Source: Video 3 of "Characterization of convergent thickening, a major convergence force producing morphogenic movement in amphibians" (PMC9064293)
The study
The authors use Xenopus laevis embryos and tissue explants to ask which force-producing movements act in the marginal zone, the ring of tissue around the vegetal endoderm, during gastrulation. Explants free the tissue from its mechanical links to the rest of the embryo.

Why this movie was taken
It shows a "giant" sandwich explant from embryos ventralized by UV irradiation before first cleavage, which lack the dorsal tissues (presumptive notochord and somites). Two whole marginal zones are pressed inner face to inner face under a cover glass, healed together and released. The explant contains the involuting marginal zone (IMZ) and non-involuting marginal zone (NIMZ); in the paper's matching figure of normal explants, the IMZ is the lower, generally less pigmented part. Single panel, greyscale, no fluorescent marker described. The movie begins at control stage 9.5, 1 h before gastrulation onset; 3 min per frame, 14 h 52 min in total. Most frames in the file appear twice. White scale bar 500 µm; no printed clock.

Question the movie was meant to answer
How do the shape of the explant and of its upper and lower regions change over time when dorsal tissues are absent?

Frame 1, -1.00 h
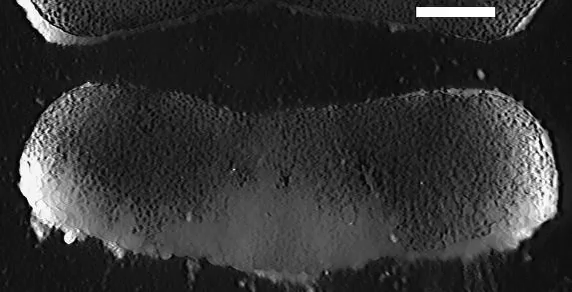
This explant is two whole marginal zones joined inner face to inner face, so the outer epithelium faces the camera while the deep mesenchymal cells, thought from other work to generate much of the force, lie hidden inside. In a normal *Xenopus* embryo, the IMZ rolls inward over the blastopore lip, and the NIMZ spreads to cover the outside. Dorsal IMZ cells intercalate mediolaterally, narrowing and lengthening the tissue (convergent extension). A marginal zone can also narrow around its circumference by thickening instead (convergent thickening). UV before first cleavage disrupts the vegetal microtubules needed for cortical rotation, so dorsal determinants are not relocated and notochord and somites do not form. With the endoderm's mechanical links also cut, any narrowing must come from the ventral-type tissue itself.

One hour before gastrulation onset, the tissue is still a broad band, about 3.4 mm along the former circumference and roughly 1 mm from animal to vegetal edge, with no constriction or extending projection along its IMZ margin. The pigmented, finely textured NIMZ grades into the paler, smoother IMZ, whose pale zone is deepest near the middle. Pigment is only an approximate guide to the boundary. Loose cells along the vegetal edge are probably left from cutting.

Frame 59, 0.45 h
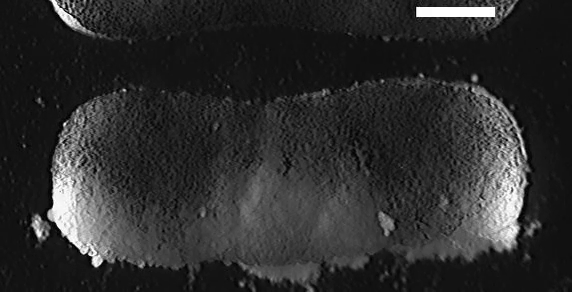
The ventralized marginal zone is already shortening around its former circumference, and it began before gastrulation onset. The explant narrows from about 3.4 to 3.0 mm, roughly 11%, steadily but slightly faster at first, and its ends draw away from loose cells left behind on the dish. Its animal-vegetal height rises by only a few per cent, so the visible area falls. That tissue has probably gone into thickness, as convergent thickening predicts, rather than into extension. Faint vegetal-to-animal ridges now cross the central IMZ, which fits bulging or buckling, though thickness itself cannot be seen here.

The IMZ and NIMZ shorten together: no IMZ taper or projection has formed, while the vegetal margin flattens and the animal notch becomes shallower. Surface tension or wound-edge contraction after release could also round up a freshly healed sandwich and shorten it this way, so the convergence cannot yet be assigned to the IMZ. A neighbouring explant shortens similarly. Preferential narrowing of the IMZ would separate the two explanations.

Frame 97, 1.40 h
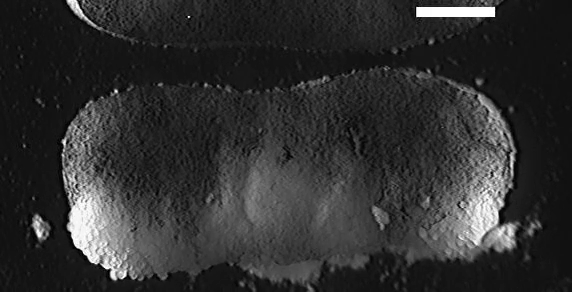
The IMZ is now starting to narrow faster than the NIMZ, the difference the earlier frames lacked. Near its vegetal ends the IMZ shortens by roughly 8-9%, against about 3% for the animal NIMZ. A shallow step forms where the two meet at each end, clearest from about 0.9 h, and the NIMZ begins to overhang. Uniform rounding or wound contraction explains this less well than convergence within the IMZ, though contraction of the cut vegetal edge could still contribute.

Animal-vegetal height rises by about 10%, as the animal edge advances and one vegetal corner pushes out, exposing large, rounded cells. Visible area therefore stays roughly constant, so this interval gives weaker evidence for overall thickening than the last. The central IMZ swellings do become more distinct, consistent with local thickening or buckling. No tapered IMZ projection forms, as expected without notochord and somites. Probably, deep ventral-type cells are crowding together, perhaps by pulling on neighbours, but they remain hidden.

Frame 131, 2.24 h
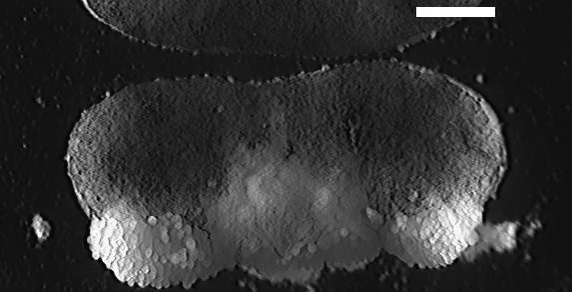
The IMZ continues to converge faster than the NIMZ, turning the shallow step at each end into a clear shoulder. The vegetal ends of the IMZ draw in steadily, narrowing it by about 9%, against roughly 3% for the NIMZ. Both ends contribute, and the tissue pulls away from loose cells beside it. Height increases by several per cent, leaving visible area nearly unchanged, so thickening still cannot be read from area alone.

The vegetal border now divides into two kinds of surface. From about 1.5 h dark, ragged creases open along it, near one end and then as a shallow V across the central margin, and large pale cells round up in place on their vegetal side. Their size suggests superficial vegetal endoderm left at the cut, which is normally made where cell size changes and most bottle cells form (PMC5896886). The creases may therefore be ventral-type bottle cells constricting their apices. A dorsal explant in this study, filmed to show bottle cells, develops a similar dark line with rounded pale cells behind it. Single apices are not resolved here, so simple buckling remains possible. Still, no axial projection emerges.

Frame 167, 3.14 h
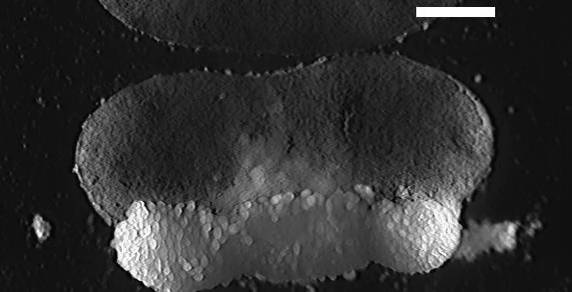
The vegetal surface is now moving over the IMZ while the explant converges. Large, rounded cells behind the dark creases form a continuous front across the central IMZ, closing the last gap by about 2.9 h, and at the midline it moves roughly 0.3-0.4 mm animalward. The central IMZ swellings move only about 0.1 mm and the NIMZ about 0.03 mm, so the epithelium ahead is gathered a little, but much more of it disappears at the front. One swelling survives ahead while the other is reached. Cells must be overriding the IMZ epithelium, or epithelium folding beneath them.

Contracting bottle cells could draw the two surfaces together, as they appear to in the dorsal explant. Deep IMZ cells could also spread animalward, as they do over NIMZ in naked ventral explants from this study. A ventral sandwich with only a few bottle cells forms no such front, which fits the first idea but does not exclude the second.

The IMZ level narrows about 10-11%, against 5% for the NIMZ, and the shoulders sharpen. Because the front hides IMZ surface, visible area cannot reveal thickening. Still no axial projection forms.

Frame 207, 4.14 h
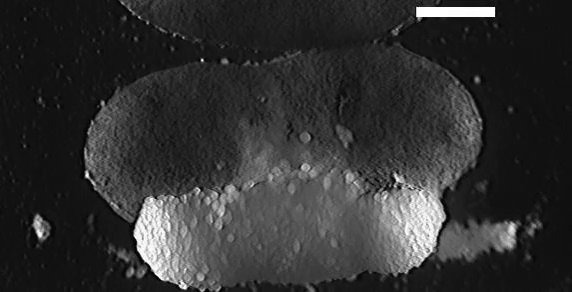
The IMZ level keeps converging at its earlier pace, while the front of rounded cells has slowed sharply. Across the vegetal ends the tissue narrows by another 11%, steadily and from both sides, against about 5% for the NIMZ, so the overhanging shoulders deepen. The front moves roughly 0.15 mm animalward at the midline, but NIMZ creases move the same way, leaving only about 0.05-0.1 mm of gain over the epithelium. Spreading or folding at the front is therefore probably nearly spent.

Behind the front, the two bulging ends and centre merge into a smoother barrel, and the cell region lengthens animal-vegetally by about a quarter at the midline. Its cells lie in animal-vegetal files near the ends, consistent with circumferential squeezing, though intercalation is not resolved. Overall height rises only about 7% and no tapered projection forms. Thickening remains plausible but unmeasured. A few rounded cells shift abruptly onto the NIMZ by 3.82 h, then stay put, probably dislodged rather than migrating.

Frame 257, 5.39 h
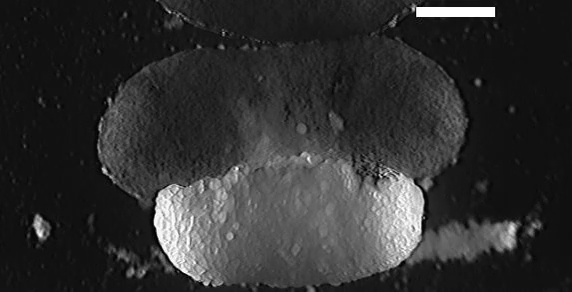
The ventral-type tissue is still converging at nearly its earlier pace, while the front of rounded cells has stopped overriding the epithelium. The IMZ level narrows by another 13%, steadily and from both sides, to about 1.7 mm, against roughly 7% for the NIMZ, so the gap persists but is somewhat smaller. The front rises about 0.07 mm at the midline, but cells lying on the NIMZ rise similarly. Front and epithelium therefore now move together, supporting the idea that spreading or folding there is spent.

The barrel lengthens about 15% at the midline, so its visible area is roughly conserved: some convergence goes into modest animal-vegetal lengthening, and thickening need not absorb all of it. Its vegetal margin rounds outward rather than tapering into a dorsal-type projection. Cells at one end stretch into longer animal-vegetal files, consistent with circumferential squeezing, though neighbour exchange is not resolved. The smoother outline and flattening animal notch suggest tissue cohesion and surface tension also contribute, but uniform rounding alone would not keep the IMZ narrowing faster.

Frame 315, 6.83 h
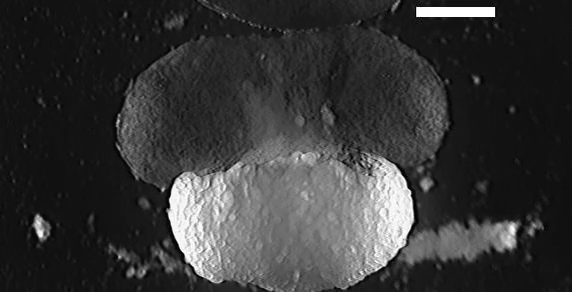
The IMZ is losing its lead in convergence: it slows while the NIMZ keeps narrowing steadily. The IMZ level shortens about 10%, to roughly 1.55 mm, with most of that before 6.1 h, whereas the NIMZ shortens about 10%, to 2.1 mm. Convergence within the IMZ may be approaching a mechanical limit. The NIMZ also lengthens about 10% at the midline as its animal notch rounds into a dome, which fits tissue surface tension, lagging pull from the IMZ, or both.

The front holds almost still while cells on the NIMZ move roughly 0.05-0.06 mm away from it, and a pale, striated strip of epithelium widens between them. Overriding has therefore stopped, and epithelium gathered or folded at the front is probably stretching or unfolding. The barrel's ends form tighter animal-vegetal files and catch more light, perhaps because their surfaces are steeper, as a thicker body would have. Its vegetal margin bows out to the edge of view, so its lengthening (at least 5%) is a minimum; no narrow dorsal-type projection is visible.

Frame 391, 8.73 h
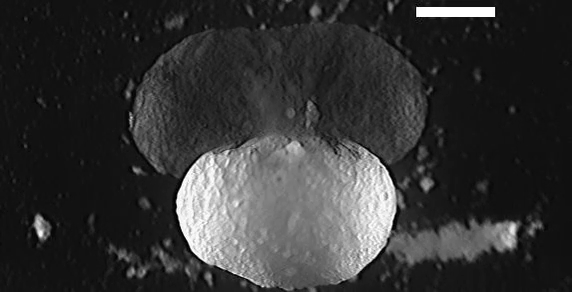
The IMZ has lost its lead in convergence, but the whole explant is still shortening around its former circumference. The IMZ level narrows about 9%, to 1.4 mm, and the NIMZ about 11%, to 1.9 mm, both fairly steadily. The shoulders persist because of earlier differential narrowing.

The epithelium at the boundary is probably re-spreading. The pale striated strip that lay ahead of the rounded cells joins the barrel's surface: the crease beside those cells fades from about 7.6 h, while a new edge against the NIMZ sharpens on the strip's animal side, roughly 70 µm ahead of the most conspicuous pale cell. Near one shoulder, a crumpled, dark-pitted patch opens into parallel streaks. The rounded cells flatten but keep their distance from cells on the NIMZ, so this is not a renewed advance. Dorsal explants from this study likewise regain smooth epithelium after bottle-cell contraction.

Overall lengthening has nearly stopped, and the animal edge, front and NIMZ cells shift animalward together, probably by drift. Visible area falls by roughly a tenth, which fits thickening, although rounding under surface tension would look similar. The barrel becomes smoother, still without a dorsal-type projection.

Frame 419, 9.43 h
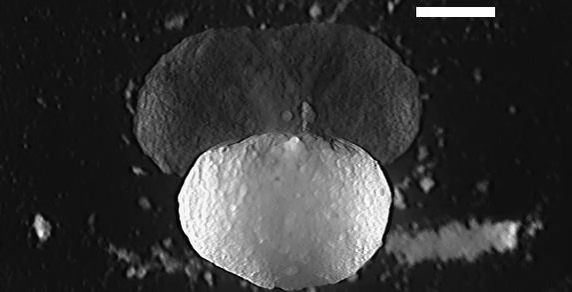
The ventralized tissue is still converging at about its recent pace, and the NIMZ narrows about as fast as the IMZ. The IMZ level shortens about 3-4%, to roughly 1.35 mm, and the NIMZ by a similar fraction, to 1.8 mm, drawn in at both ends. Overall animal-vegetal height hardly changes, so visible area falls by a few per cent, again consistent with thickening rather than extension, although rounding under surface tension would do the same.

At the midline the boundary closes on the NIMZ. The rounded cells lying on the NIMZ move slightly vegetally, while the IMZ's animal rim and the conspicuous pale cell just behind it move animalward. The distance between those cells shortens by about 40 µm, mostly before 9.1 h. The re-spread striated strip between pale cell and rim keeps its width, so the surface being lost from view is NIMZ epithelium just ahead of the rim. It could be contracting, folding in, or being hidden as the IMZ rim bulges. The IMZ-side surface continues to smooth, and still no dorsal-type projection forms.

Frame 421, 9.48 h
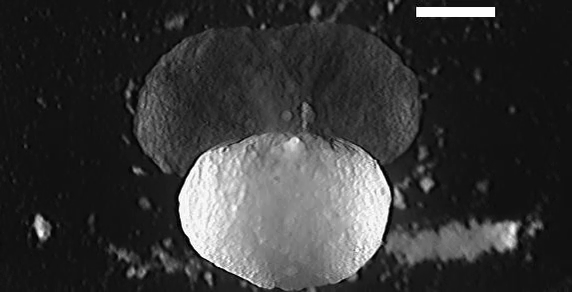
The ventralized tissue shows no resolvable change over these three minutes. The IMZ level stays about 1.35 mm wide and the NIMZ about 1.8 mm, while the shoulders and vegetal margin hold their positions. At the recent pace of roughly 4-5% per hour, convergence would draw in each width by only a few micrometres, about one pixel or less, so this stillness does not mean that convergence has stopped.

The tissue also shows no sudden contraction or recoil. The conspicuous pale cell keeps its distance from the rounded cells on the NIMZ, and the creases along the boundary stay in place. The boundary's closing on the NIMZ, described before, is therefore neither continued nor reversed at a detectable rate. Slight differences in the IMZ's surface relief are too small to read as cell rearrangement, and they cannot separate active thickening from rounding under surface tension.

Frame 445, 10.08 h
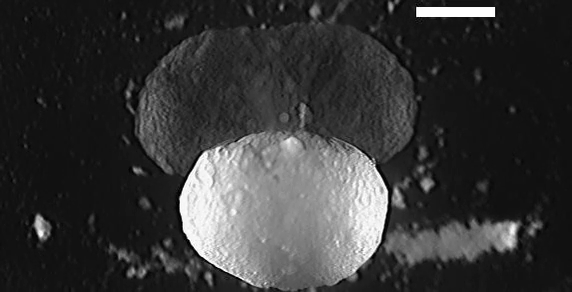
The ventralized tissue is still converging, but more slowly. The IMZ level narrows about 2%, to roughly 1.32 mm, and the NIMZ by a similar fraction, to about 1.78 mm, so neither region leads. The midline cells shift slightly toward one side together, so the unequal movement of the two ends is probably partly drift. Animal-vegetal height does not measurably change, so the small loss of visible area again fits thickening or rounding under surface tension rather than extension.

At the midline, the conspicuous pale cell broadens from a compact knob into a low mound, and the rounded cells on the NIMZ end about 10-20 µm closer to the IMZ's animal rim. The rim therefore keeps closing on the NIMZ, slowly. Near one shoulder, the IMZ surface bulges into larger, more distinct swellings, perhaps cells crowded as the surface contracts. Smoothing is thus no longer uniform, but these swellings do not show whether deep cells are rearranging, and no dorsal-type projection forms.

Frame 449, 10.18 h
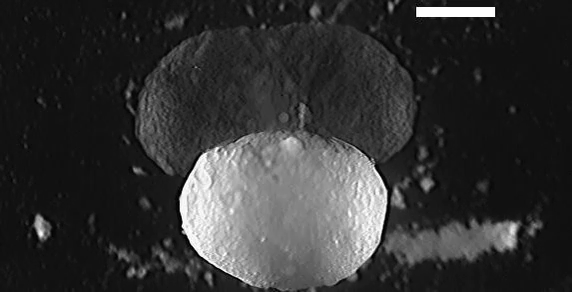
The ventralized tissue shows almost no resolvable change over these six minutes. The IMZ level stays about 1.32 mm wide and the NIMZ about 1.78 mm. At the recent slow pace, convergence would remove only several micrometres from each, so this pause cannot be told apart from continued slow narrowing. The shoulders and the rounded vegetal margin also hold their positions, with no sudden contraction, relaxation or new projection.

At the midline, the low pale mound keeps its place beneath the rounded cells on the NIMZ, so the gap between those cells and the IMZ's rim neither shrinks nor widens detectably. The elongated swelling near one shoulder persists, but six minutes is too short to tell a stable fold from a slow, passing bulge. A small bump also stands out on the margin below that shoulder, perhaps a cell squeezed outward or a loosely attached one. The IMZ's dimming is probably a lighting or exposure shift, so its clearer surface relief is not evidence of cell rearrangement.

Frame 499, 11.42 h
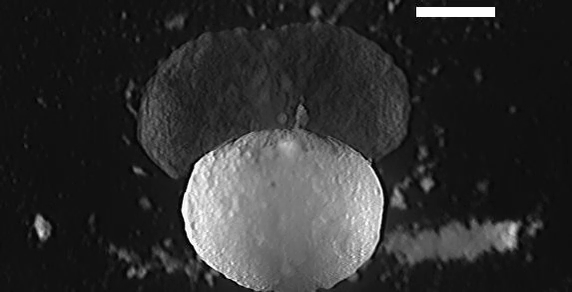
The ventralized tissue is still converging, but slowly: over 1.2 h the IMZ narrows about 3%, to 1.28 mm, and the NIMZ also about 3%, to 1.73 mm, mostly from one end. Neither region leads.

The IMZ now appears to lengthen slightly as well. A small dark mark on its surface drifts vegetally by about 40 µm while the animal rim barely moves, and the vegetal margin bows past the edge of view. This lengthening could absorb some of the convergence, so these frames give little evidence for thickening, though local surface sliding could also move the mark. Still no tapered projection forms.

Behind the rim, the pale mound spreads and flattens and moves about 25 µm farther from the rim, so the striated IMZ surface between them widens. At the same time the rounded cells on the NIMZ come about 15-25 µm closer to the rim. IMZ surface is thus gaining at the boundary while NIMZ surface is lost from view. The swellings near one shoulder subside. A rounded cell near the vegetal margin moves outward, protrudes by 11.23 h, then disappears, probably shed.

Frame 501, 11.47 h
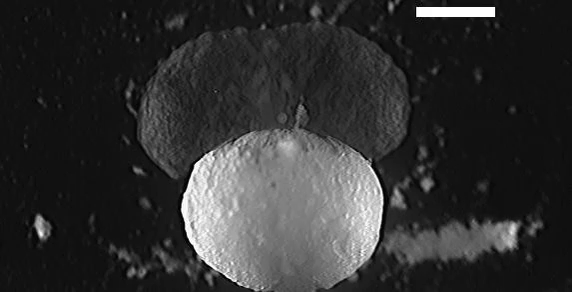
The ventralized tissue shows no resolvable change over these three minutes. The IMZ stays about 1.28 mm wide and the NIMZ about 1.73 mm. At their recent pace, each would narrow by only 1-2 µm, less than one pixel, so convergence may well be continuing unseen.

The dark mark on the IMZ also keeps its distance from the animal rim, but its earlier vegetal drift would likewise be too small to detect here, so the slight lengthening is neither supported nor weakened. The rounded cells on the NIMZ hold their place beside the rim, with no sudden recoil or contraction at the boundary. The pale patch below them remains recognisable, so its cell or cells have flattened without blending fully into the surface. Small differences in the IMZ's surface relief do not show cell rearrangement.

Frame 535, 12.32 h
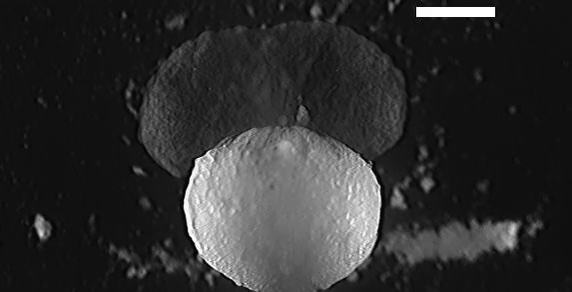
The ventralized tissue is still converging slowly: in 0.85 h the IMZ narrows about 2-3%, to 1.25 mm, and the NIMZ about 2%, to 1.69 mm, so neither region leads.

The boundary between them is closing faster than in the previous hour. The IMZ's animal rim advances about 20 µm animalward while the small rounded cell on the NIMZ moves slightly vegetally, ending almost against it, and the stalk of the neighbouring cell cluster disappears at the rim. NIMZ epithelium is therefore being tucked under or hidden by the IMZ. The pale patch just behind the rim stays put, so the striated surface between patch and rim widens by about 20 µm. The rim is probably bulging over the boundary, as a thickening or rounding body would, or gaining unfolding epithelium, rather than the whole surface sliding forward.

The dark mark moves vegetally by only about 10 µm, away from both patch and rim, which supports slight IMZ lengthening. Swellings look sharper near one shoulder, but outline and landmarks do not change with them. No dorsal-type projection forms.

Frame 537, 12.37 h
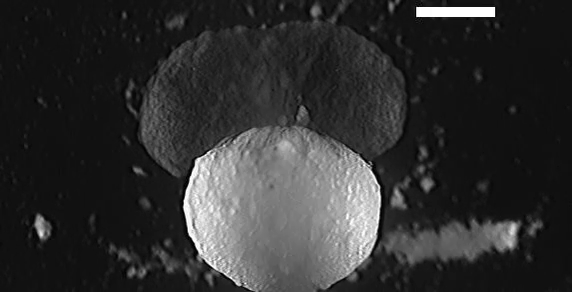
The ventralized tissue shows no resolvable movement over these three minutes. The IMZ stays about 1.25 mm wide and the NIMZ about 1.69 mm; at the recent pace each would narrow by only 1-2 µm, so slow convergence may well be continuing. The rounded cells on the NIMZ stay almost against the IMZ's rim, and the pale patch and dark mark keep their spacing, so the closing of the boundary and the slight IMZ lengthening are neither supported nor weakened.

The one visible difference is that the sharp swellings near one shoulder are gone by 12.35 h. Cells could relax that quickly, but the IMZ's outline and landmarks hold still in the same step, so an image-encoding change is more likely and the swellings are no evidence of buckling.

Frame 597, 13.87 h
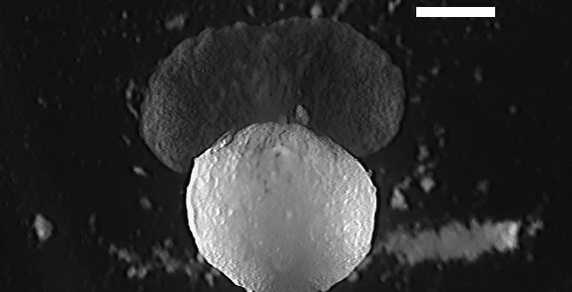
The ventralized tissue is still converging slowly, and the IMZ has regained a small lead. Over 1.5 h the IMZ narrows gradually by about 4%, to roughly 1.2 mm, more from one end than the other, while the NIMZ narrows only about 1%, to 1.67 mm.

The IMZ is probably lengthening too, mainly at its animal rim. The front advances about 20-25 µm, but so does the animal edge, so NIMZ height hardly changes. The IMZ's dark mark moves slightly vegetally, ending about 45 µm farther from the front. The pale patch keeps nearly its spacing from the mark, so most new surface appears between patch and front, where creases become clearer. Epithelium could be unfolding or stretching there, or the rounded body tilting. The small rounded cell stays against the front, so the fast boundary closing has paused.

Further dark spots emerge near the patch and mark, perhaps pigment concentrated in contracting or dying cells. Still no dorsal-type projection forms.

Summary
In this ventralized explant the marginal zone shortens around its former circumference with most vegetal endoderm cut away and little or no notochord or somite, so ventral-type tissue itself must generate the narrowing. Convergence began during the hour before gastrulation onset, when IMZ and NIMZ shortened together. From about 0.9 h the IMZ narrowed faster, leaving overhanging NIMZ shoulders. By 3.14 h large pale cells, probably superficial vegetal endoderm, had advanced as a front over the IMZ epithelium; this stalled by about 5 h. From about 6 to 9 h striated epithelium reappeared ahead of them and joined the IMZ surface. The IMZ lost its lead meanwhile, and slow convergence continued to 13.87 h.

The IMZ level fell from roughly 3.4 to 1.2 mm and the NIMZ to 1.67 mm, while midline height rose from about 1.1 to at least 1.7 mm. Visible area shrank overall, so tissue probably went into thickness as well as modest lengthening. Convergent thickening fits this: similar ventralized explants pull with up to 2 µN, while cut and healed animal cap explants generate no significant tension (PMC5896886). Tissue surface tension probably contributes too.

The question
Without dorsal tissues the explant changes from a broad band into a rounded, barrel-like IMZ beneath a wider, domed NIMZ. The IMZ converges more, roughly 65% against 50%, and never forms a tapered axial projection. The movie answers the shape question clearly: compare -1.00 h (band), 3.14 h (shoulders), 9.43 h (rounded body) and 13.87 h (end state). In the study's normal giants, by contrast, the IMZ converges and then extends into a long projection. The movie only partly answers how. Preferential IMZ narrowing from 0.9 to about 6 h argues against uniform rounding alone, but thickness and deep cells are unseen here, and the vegetal edge leaves view late. A ventral explant filmed from the side, apparently IMZ, grows about half as tall again over 6 h, which supports thickening. This is still one ventralized explant.

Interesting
1. The pale-cell front moves 0.3-0.4 mm animalward between 2.24 and 3.14 h, after dark creases open along the same line. A dorsal explant filmed to show bottle cells looks alike, so bottle-cell contraction may draw endoderm over the IMZ epithelium; spreading deep IMZ cells could do it too. The movement is clear, the mechanism is not. Blocking apical constriction, with lineage labels and optical sections, would distinguish these.

2. The NIMZ keeps narrowing after the IMZ slows, matching its rate by 6.8-8.7 h. It could converge actively or be pulled late by the IMZ. In this study's separate double explants the NIMZ shortens only about a fifth and the IMZ about two-fifths, so pull from the IMZ probably matters here. Those explants were not described as ventralized; cutting the regions apart in this explant at about 5 h would test it.

3. Striated epithelium appears at the boundary around 5.4-6.8 h, joins the IMZ surface by 8.7 h and widens again from about 10 h, while the NIMZ just ahead is lost from view. Folded epithelium may be re-spreading as the IMZ rim bulges over the NIMZ. My confidence is moderate, because it rests on a few surface cells and viewing angle may change. Membrane-labelled side views would show whether it unfolds or stretches.

